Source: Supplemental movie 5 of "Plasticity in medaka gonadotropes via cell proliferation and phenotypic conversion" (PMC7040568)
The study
The authors use transgenic medaka fish (Oryzias latipes) to examine the two gonadotrope cell types, which make the reproductive hormones Lh and Fsh, in the pituitary and in primary culture.

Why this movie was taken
It follows living gonadotropes after dissociation from adult male tg(lhb-hrGfpII/fshb-DsRed2) pituitaries. Green (hrGfpII) reports lhb promoter activity and marks Lh cells; red (DsRed2) reports fshb promoter activity and marks Fsh cells. Grey is brightfield, which also shows unlabelled cells. Single panel, confocal, 40X oil objective. For movie 5 the stated interval is 15 min, from 1 h after plating and for 72 h; no treatment is mentioned. No clock or scale bar is visible in the two frames seen.

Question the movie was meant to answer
How do Lh and Fsh cells behave over time in culture, in shape, position, relation to other cells and fluorescence?

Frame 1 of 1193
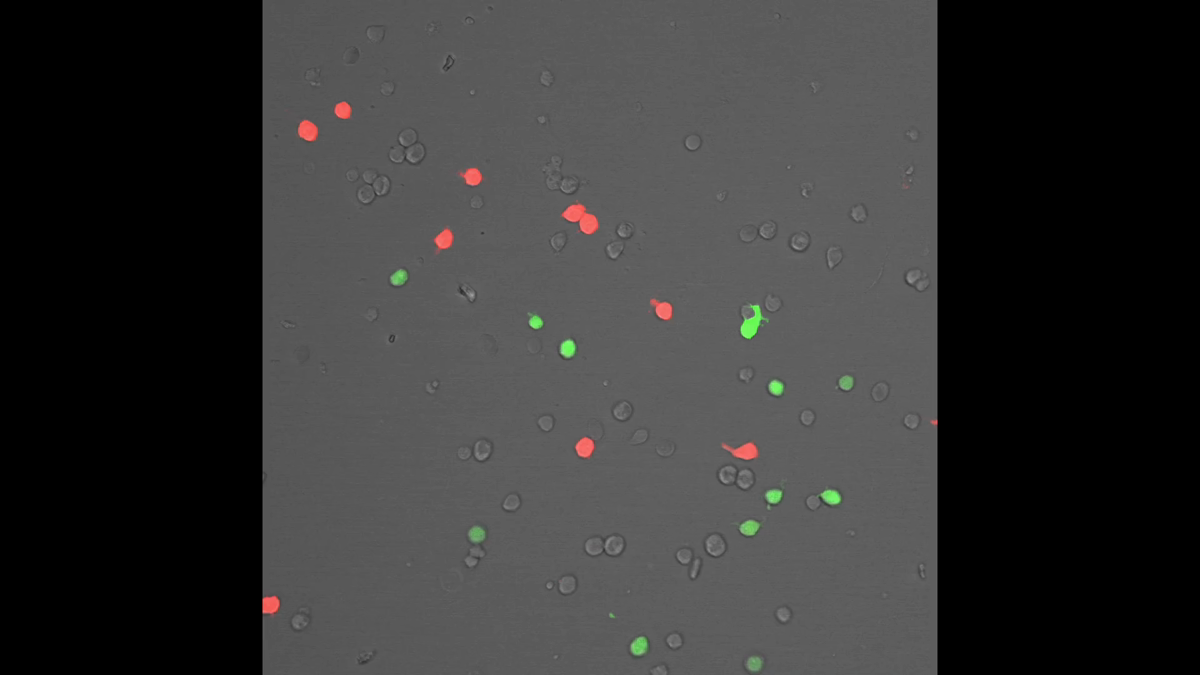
These are gonadotropes removed from the adult male medaka pituitary, where they normally sit among other endocrine cells and secrete Lh and Fsh into the blood to drive the gonads. In teleosts, unlike mammals, the two hormones come largely from separate cells, and hypothalamic Gnrh neurons reach the pituitary directly. Dissociation strips away that innervation, the blood supply and most neighbours, so the culture tests what each cell type does by itself: whether it spreads, moves, finds partners or changes which hormone promoter it uses.

At this point the cells look newly settled. Most are rounded and scattered singly or in small groups, as expected when enzymes and shear have cut their adhesions and little spreading has occurred. Every labelled cell appears to carry only one reporter, hrGfpII or DsRed2, so no double-labelled gonadotrope is evident. Lh cells differ widely in hrGfpII brightness, which may reflect different lhb promoter histories, since the protein accumulates, though focal height also contributes. Several cells of both types already bear short processes, and one bright Lh cell curves around an unlabelled neighbour with fine branches; these may be new outgrowths or remnants of their shape in tissue. The unlabelled majority probably includes other endocrine cells and some blood cells.

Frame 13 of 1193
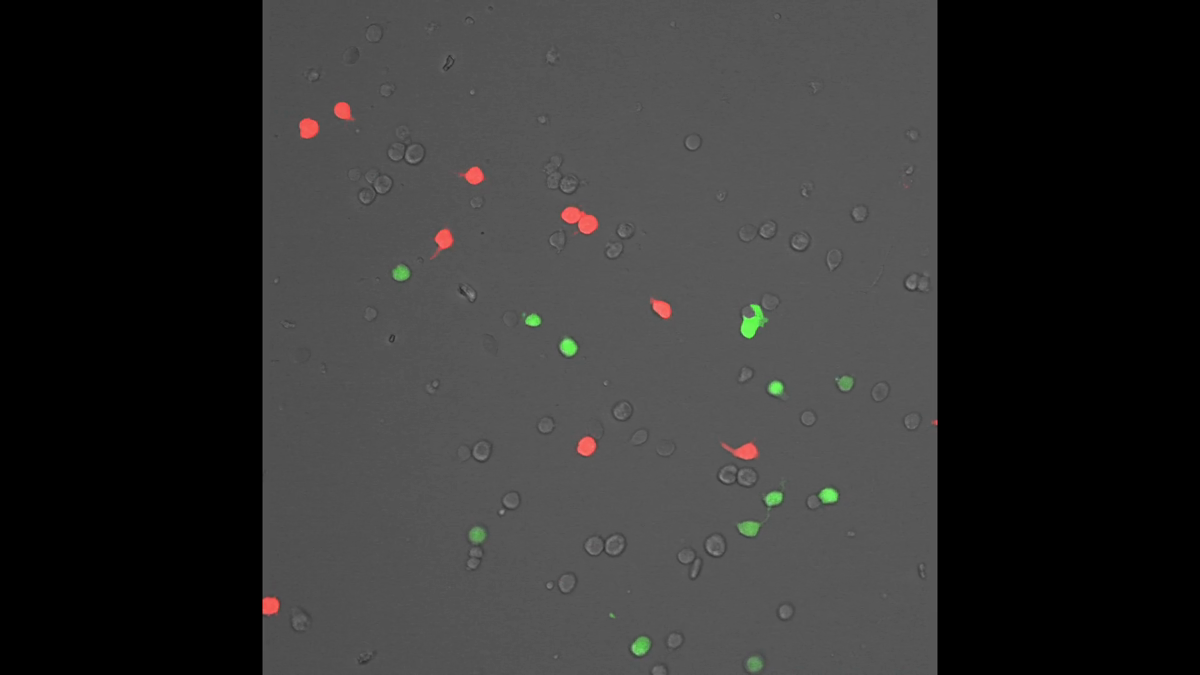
The gonadotropes are testing their surroundings with processes while their cell bodies stay nearly in place. One Fsh cell that was smooth and round has put out a thin tail late in this interval, and another has lengthened the short process it already had, towards a nearby Lh cell but without reaching it. Some of the processes noted earlier are therefore growing in culture rather than being remnants of tissue shape. Others are withdrawn: one cell of the touching Fsh pair loses its pointed end and rounds up, and a third Fsh cell replaces a knobbed extension with a blunt taper.

Among Lh cells, a fine strand now appears to span the gap between two neighbours, though contact is not proven. This extension and retraction probably reflects actin-driven probing, with processes kept where adhesion holds. Neither reporter changes clearly and no labelled cell switches type, as expected for stable fluorescent proteins over so short a period.

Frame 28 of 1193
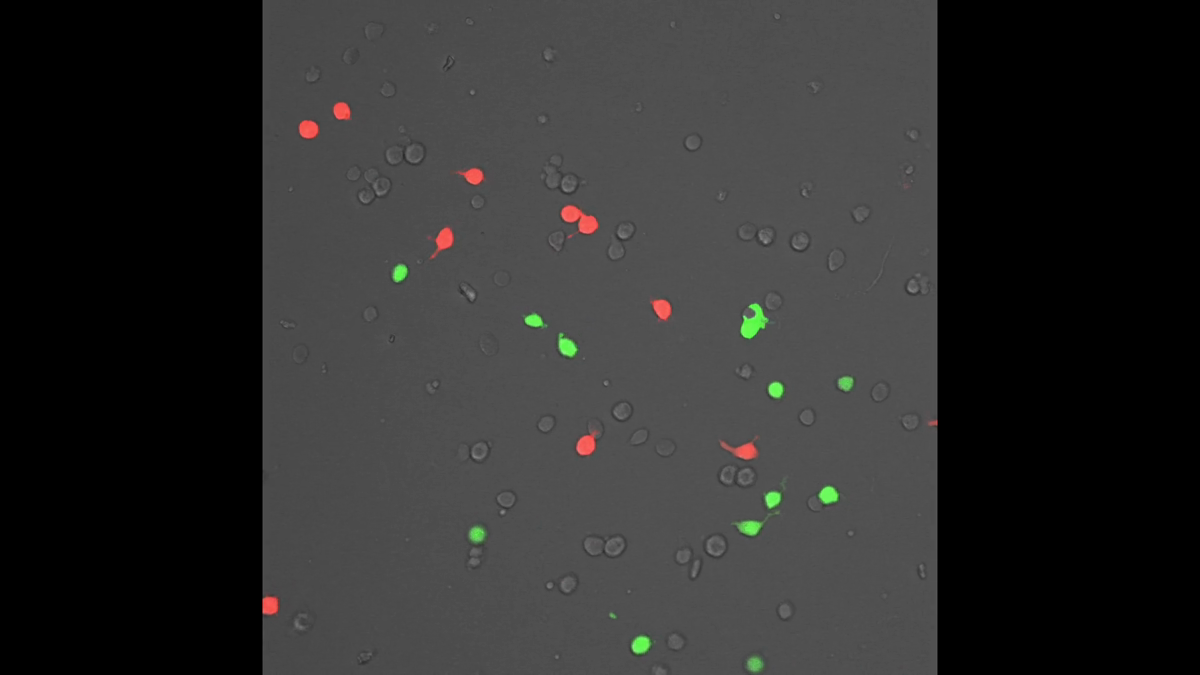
The gonadotropes keep their cell bodies almost in place but become more polarised, adding processes at new sites while withdrawing others. The elongated Fsh cell grows a second, thinner process from its opposite end and becomes bipolar. Another Fsh cell extends a short protrusion onto an adjoining unlabelled cell, and the lower cell of the Fsh pair grows a fine process towards a different unlabelled cell. Probing is therefore not confined to other gonadotropes.

Two nearby Lh cells lose their compact shapes and point processes into the gap between them without meeting. A local cue might guide them, but chance is equally possible. Another Lh cell withdraws its short tail and rounds up. The strand noted earlier between two Lh neighbours now ends beside its apparent target, arguing against a stable bridge, while its parent cell grows an opposite process.

hrGfpII rises abruptly in most Lh cells at once, which suggests a detection or focus change rather than lhb promoter induction. No labelled cell switches reporter.

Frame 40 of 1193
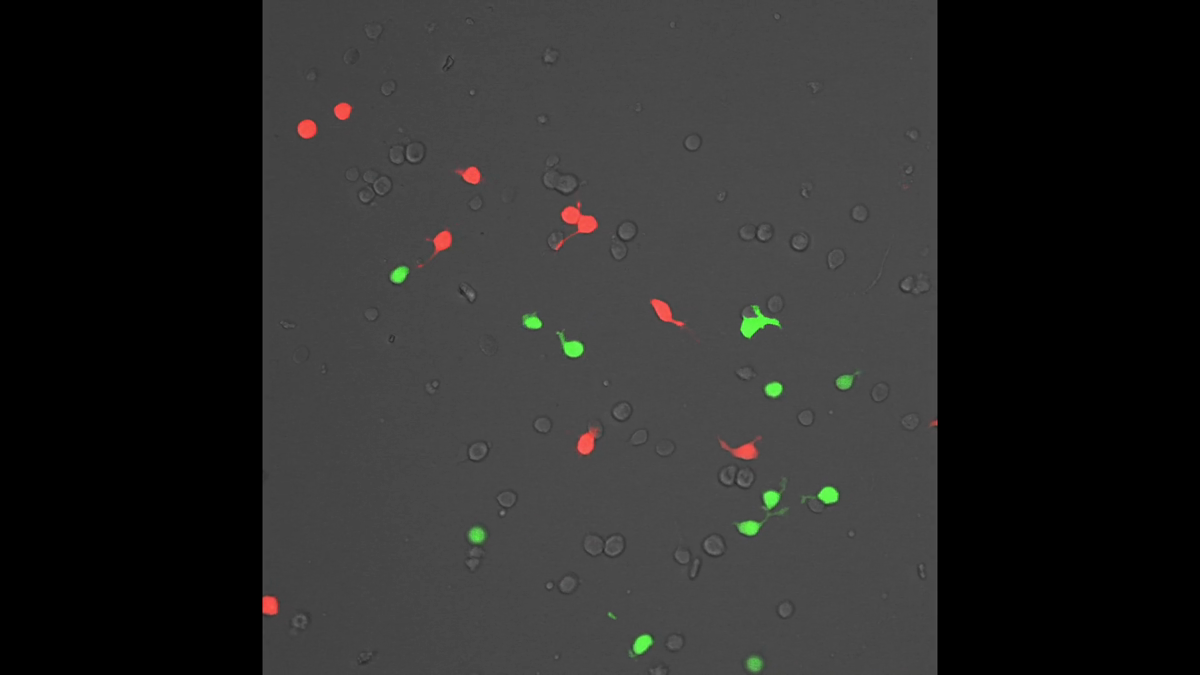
The gonadotropes are turning short probes into more substantial arms, and several change polarity. The curved Lh cell first sends out a thin filament, then fills the same side with a thick, tapering arm while withdrawing one side of its wrap around the unlabelled neighbour. This order suggests an actin-rich tip explores first and cytoplasm, probably with microtubules, follows. A compact Fsh cell quickly becomes spindle-shaped with a stout tail, whose faint tip then lengthens more slowly.

Contact with unlabelled cells is gaining ground: the lower cell of the Fsh pair extends its process onto one, where the tip thickens, and another Fsh cell broadens its protrusion over its neighbour. Whether these contacts adhere or signal is unknown.

The two Lh cells that pointed at each other weaken the guidance idea: one withdraws and ruffles on its far side, while the other's process keeps growing. Two other, previously compact Lh cells start new processes. No labelled cell switches reporter, so this remodelling shows no link to a change in hormone identity.

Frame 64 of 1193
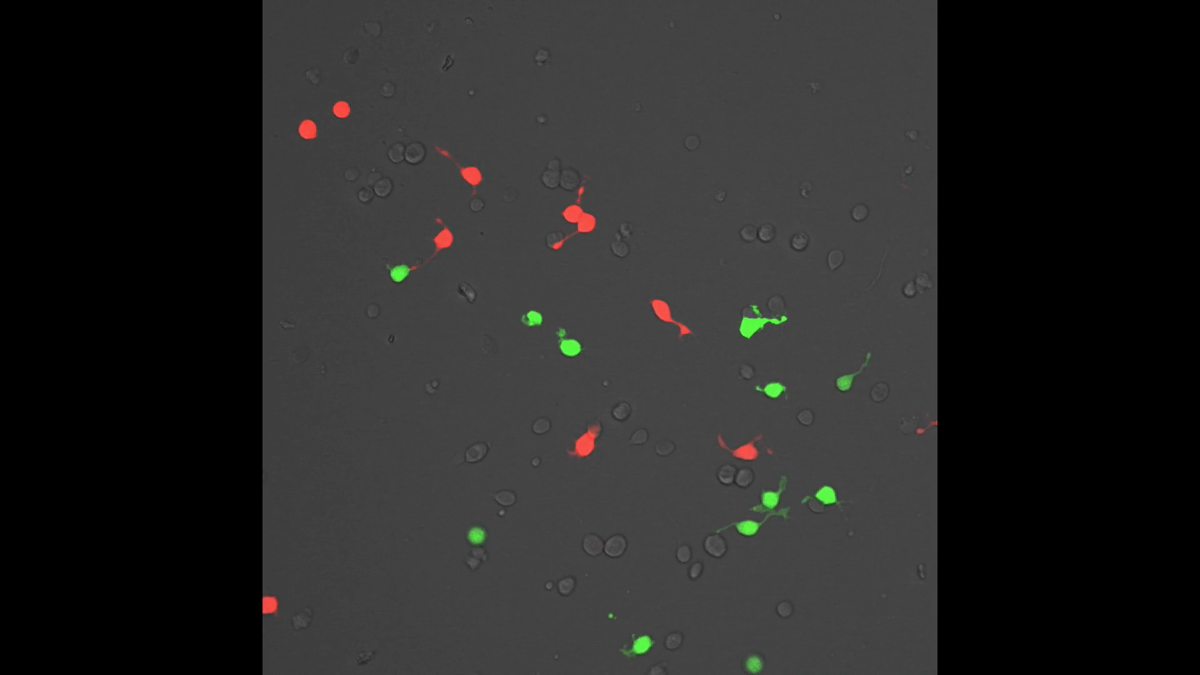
The gonadotropes are now making lasting arms, and one Fsh cell appears to reach an Lh cell. Its long process advances steadily until the tip meets the Lh cell, which has fine projections on its far side by the end. The bodies stay apart, so this reach comes from outgrowth rather than migration, but adhesion or signalling remains unproven.

Another Fsh cell first withdraws its short process, then extends one towards a small unlabelled cell and a longer one on the other side. The spindle-shaped Fsh cell loses its faint distal filament as its tail tip broadens into a foot, probably spreading and gripping the substrate. A smooth, compact Lh cell sprouts at both ends, while another lengthens its single arm.

The Lh cell whose process was still growing across the gap now shortens it to a ruffled tip, further weakening the guidance idea. Several labelled cells stay round, so competence or attachment probably varies. In mice, Gnrh promotes such outgrowth; if this culture is untreated, sprouting here does not require added Gnrh.

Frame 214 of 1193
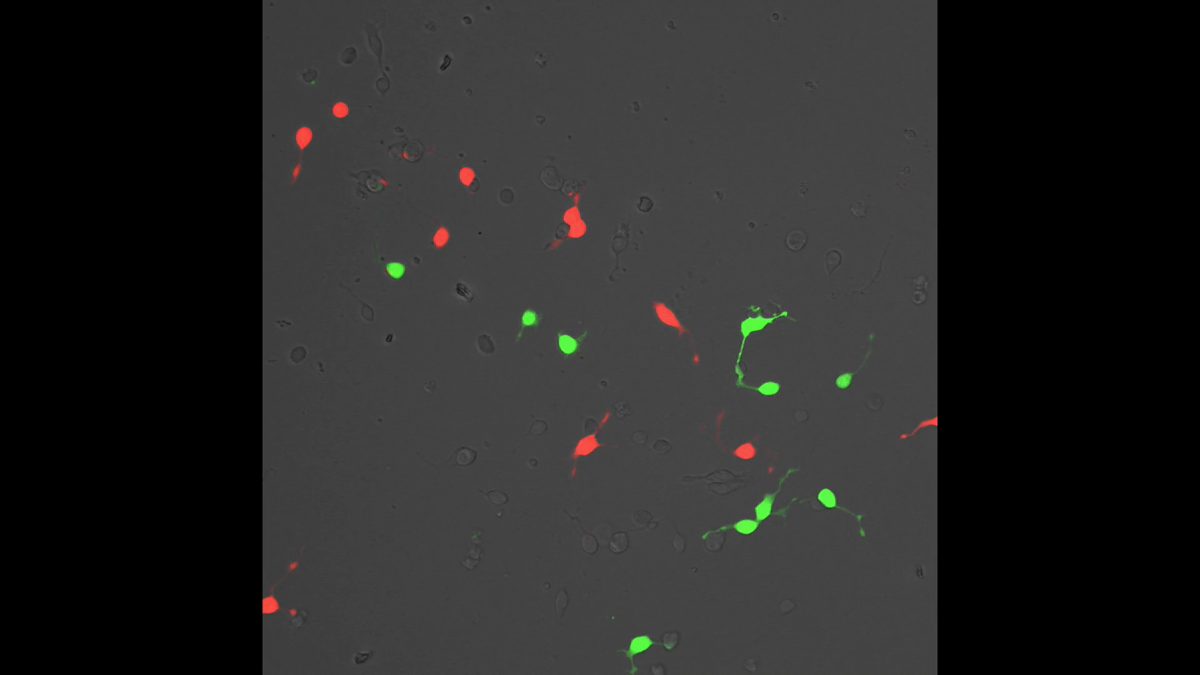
The Lh cells are now linking through their processes. One lengthens its arm to an unlabelled cell and curls around it. Later, the curved Lh cell rapidly sends down a new arm that meets the same site, and the joined path thins into a strand. The cells may sense each other or share the unlabelled cell as a foothold; adhesion or cytoplasmic continuity is unproven. Elsewhere, bridges between medaka Lh cells tightened soon after contact, and half shortened until the cell bodies met (PMC7842944). Two other Lh cells draw their bodies together, perhaps by such tension.

The Fsh cell touching its Lh target sends a second arm to an unlabelled cluster. Its first arm fades late, but fine arms elsewhere fade with it as focus drifts, and a DsRed2 spot stays at the Lh cell, so retraction is not shown. A neighbouring Fsh cell shows bright tips on unlabelled cells with little visible shaft, probably for the same reason. Formerly round Fsh cells sprout midway, showing delayed competence.

Two round, dimmer Lh cells vanish abruptly at different times, fitting lysis or detachment better than lhb shutdown. Unlabelled cells also become bipolar, so outgrowth is not gonadotrope-specific. No reporter switching is evident.

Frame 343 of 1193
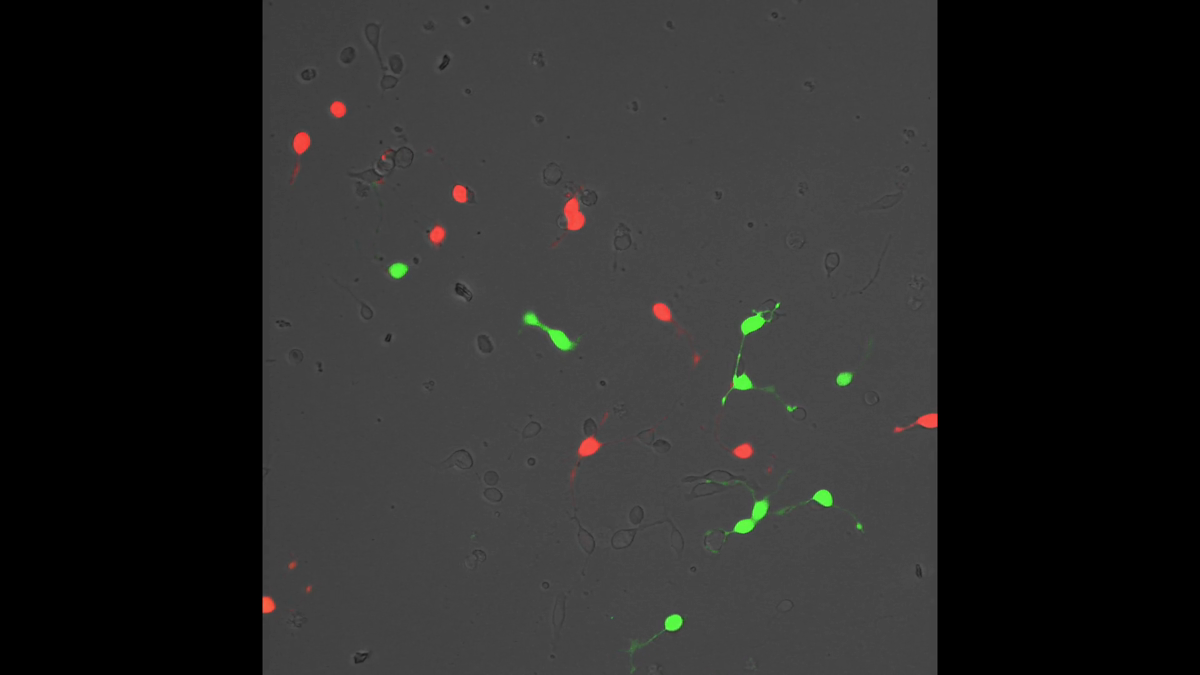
The Lh cells now move their bodies along arms already laid down, so contact no longer depends on outgrowth alone. The Lh cell that shared an unlabelled foothold with the curved Lh cell first extends an opposite arm, then moves to the junction, and is touching the curved cell's strand by the end. A lower Lh cell moves towards and past an unlabelled neighbour and rounds up, leaving a thin trailing arm. Anchored tips and actomyosin tension would explain such pulling, but force was not measured.

Two other Lh cells first show a faint strand between them, which thickens as they draw together; they then separate slightly but stay joined in a dumbbell. This looks like a durable bridge, though whether membranes or cytoplasm fuse is unresolved.

An Fsh cell's thin arm now appears to reach the relocated Lh cell, so the two types may also connect. Another Fsh cell shortens its body while its bright arm tip stays put, so Fsh cells change mainly through their arms.

The Fsh cell at the field's edge starts to gain hrGfpII early in this interval and ends at about four times its starting level, with DsRed2 unchanged. Other Fsh cells stay flat, making bleed-through unlikely, so its lhb promoter has probably become active.

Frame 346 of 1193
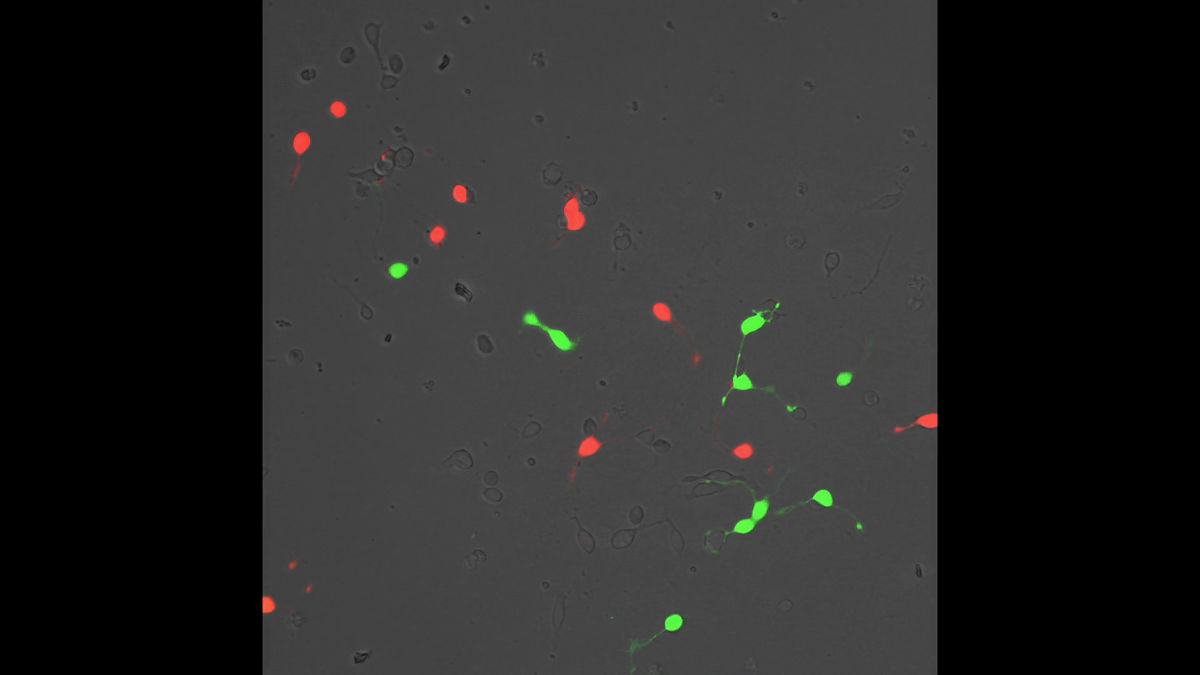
The gonadotropes show no visible change over these few frames. The dumbbell-shaped Lh pair, the strand from the curved Lh cell to its relocated partner, and the thin Fsh arm reaching that partner all keep their form, and the edge Fsh cell keeps both reporters.

This says little about how stable the contacts are. Each image is held for about three movie frames, so these views are at most one imaging interval apart and may show the same moment. The stillness therefore neither shows that the arms are firmly anchored nor that the pulling inferred earlier has stopped. The Fsh-to-Lh contact likewise remains an apparent overlap, with adhesion or signalling still untested.

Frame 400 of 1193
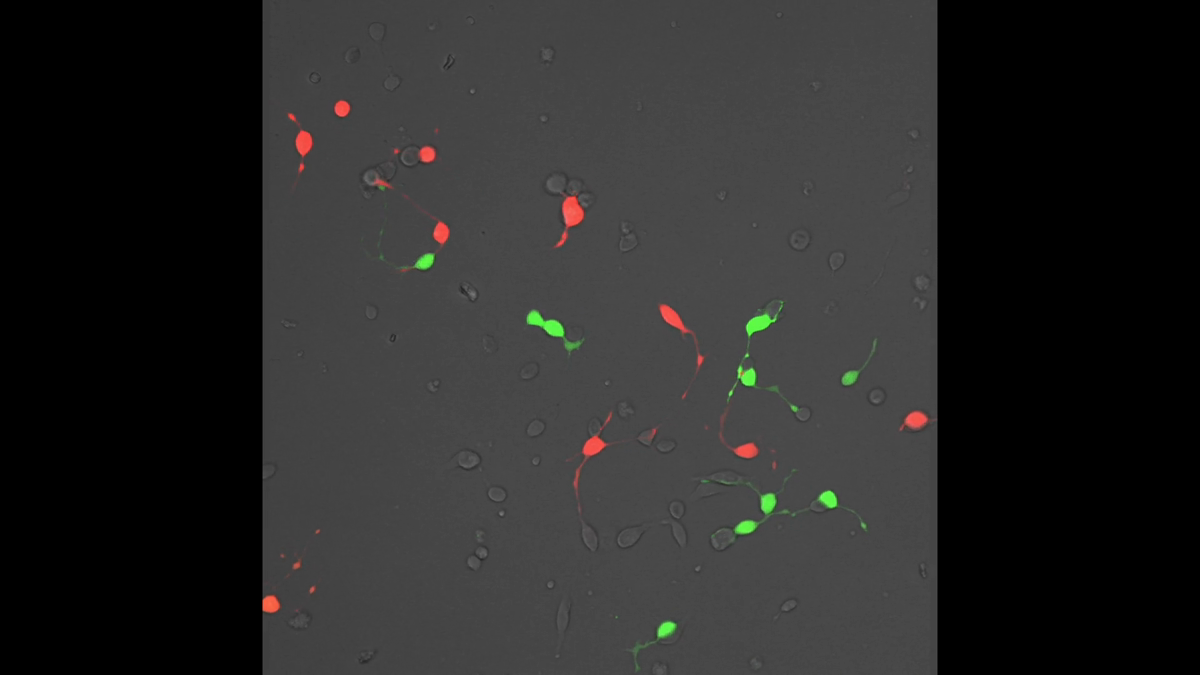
The Fsh cells now pull their bodies along their arms too, so the earlier idea that they change mainly through outgrowth was too narrow. A sharper focal plane early in this interval reveals fine arms across the culture, so their sudden appearance is not growth. It also shows that the Fsh tips on the unlabelled cluster have thin shafts, making detached fragments less likely.

The Fsh cell whose arm arches to that cluster creeps along it, then speeds up late and ends rounded against an unlabelled cell. This fits anchored tips and actomyosin shortening, with a sudden loss of rear grip as one possible trigger. A second Fsh cell keeps its arm to the cluster while another runs under an Lh cell. That Lh cell elongates and slides along this arm towards the Fsh body, perhaps using it as a track.

The dumbbell Lh bodies close up late, leaving a trailing foot, while a leftmost Fsh cell grows an opposite arm. No reporter switching is evident.

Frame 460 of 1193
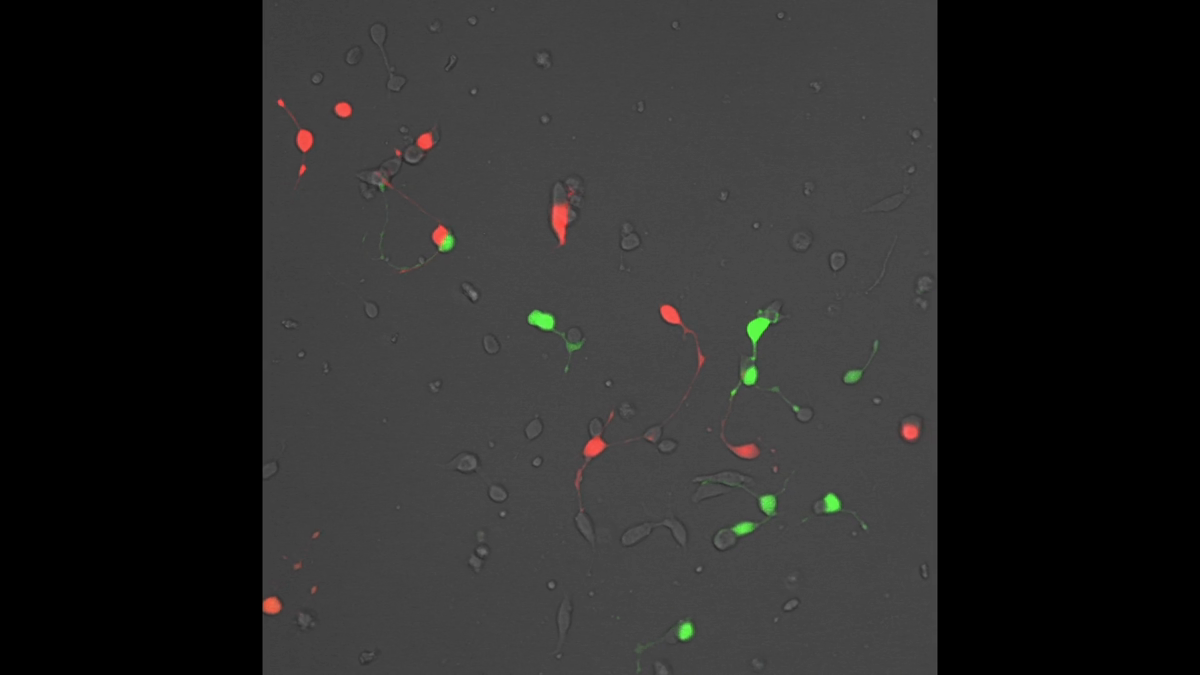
The gonadotropes are turning links made by their arms into direct contact between cell bodies. The Lh cell that was sliding along the Fsh arm reaches the Fsh body early, then stays pressed against it and shifts slightly to one side, leaving its own thin arm behind. Holding on after fast travel suggests adhesion, perhaps through cadherins, and the separate reporters give no sign of fusion. The dumbbell Lh pair closes fully only now, soon after the Fsh–Lh meeting.

Other links fail or change. The strand from the lower Lh pair to the Lh cell beside it thins until a gap appears, so these bridges are not always durable. The bottom Lh cell rounds up away from its anchored arm.

The Fsh pair that has touched since the start, its two bodies now hard to tell apart, lines up with unlabelled material as one spindle with a sharp DsRed2 border, and another Fsh cell gains an unlabelled cap. Adjacent unlabelled cells seem likelier than DsRed2-excluding regions of the same cell. Unlabelled cells also join by fine processes, so networking is not gonadotrope-specific.

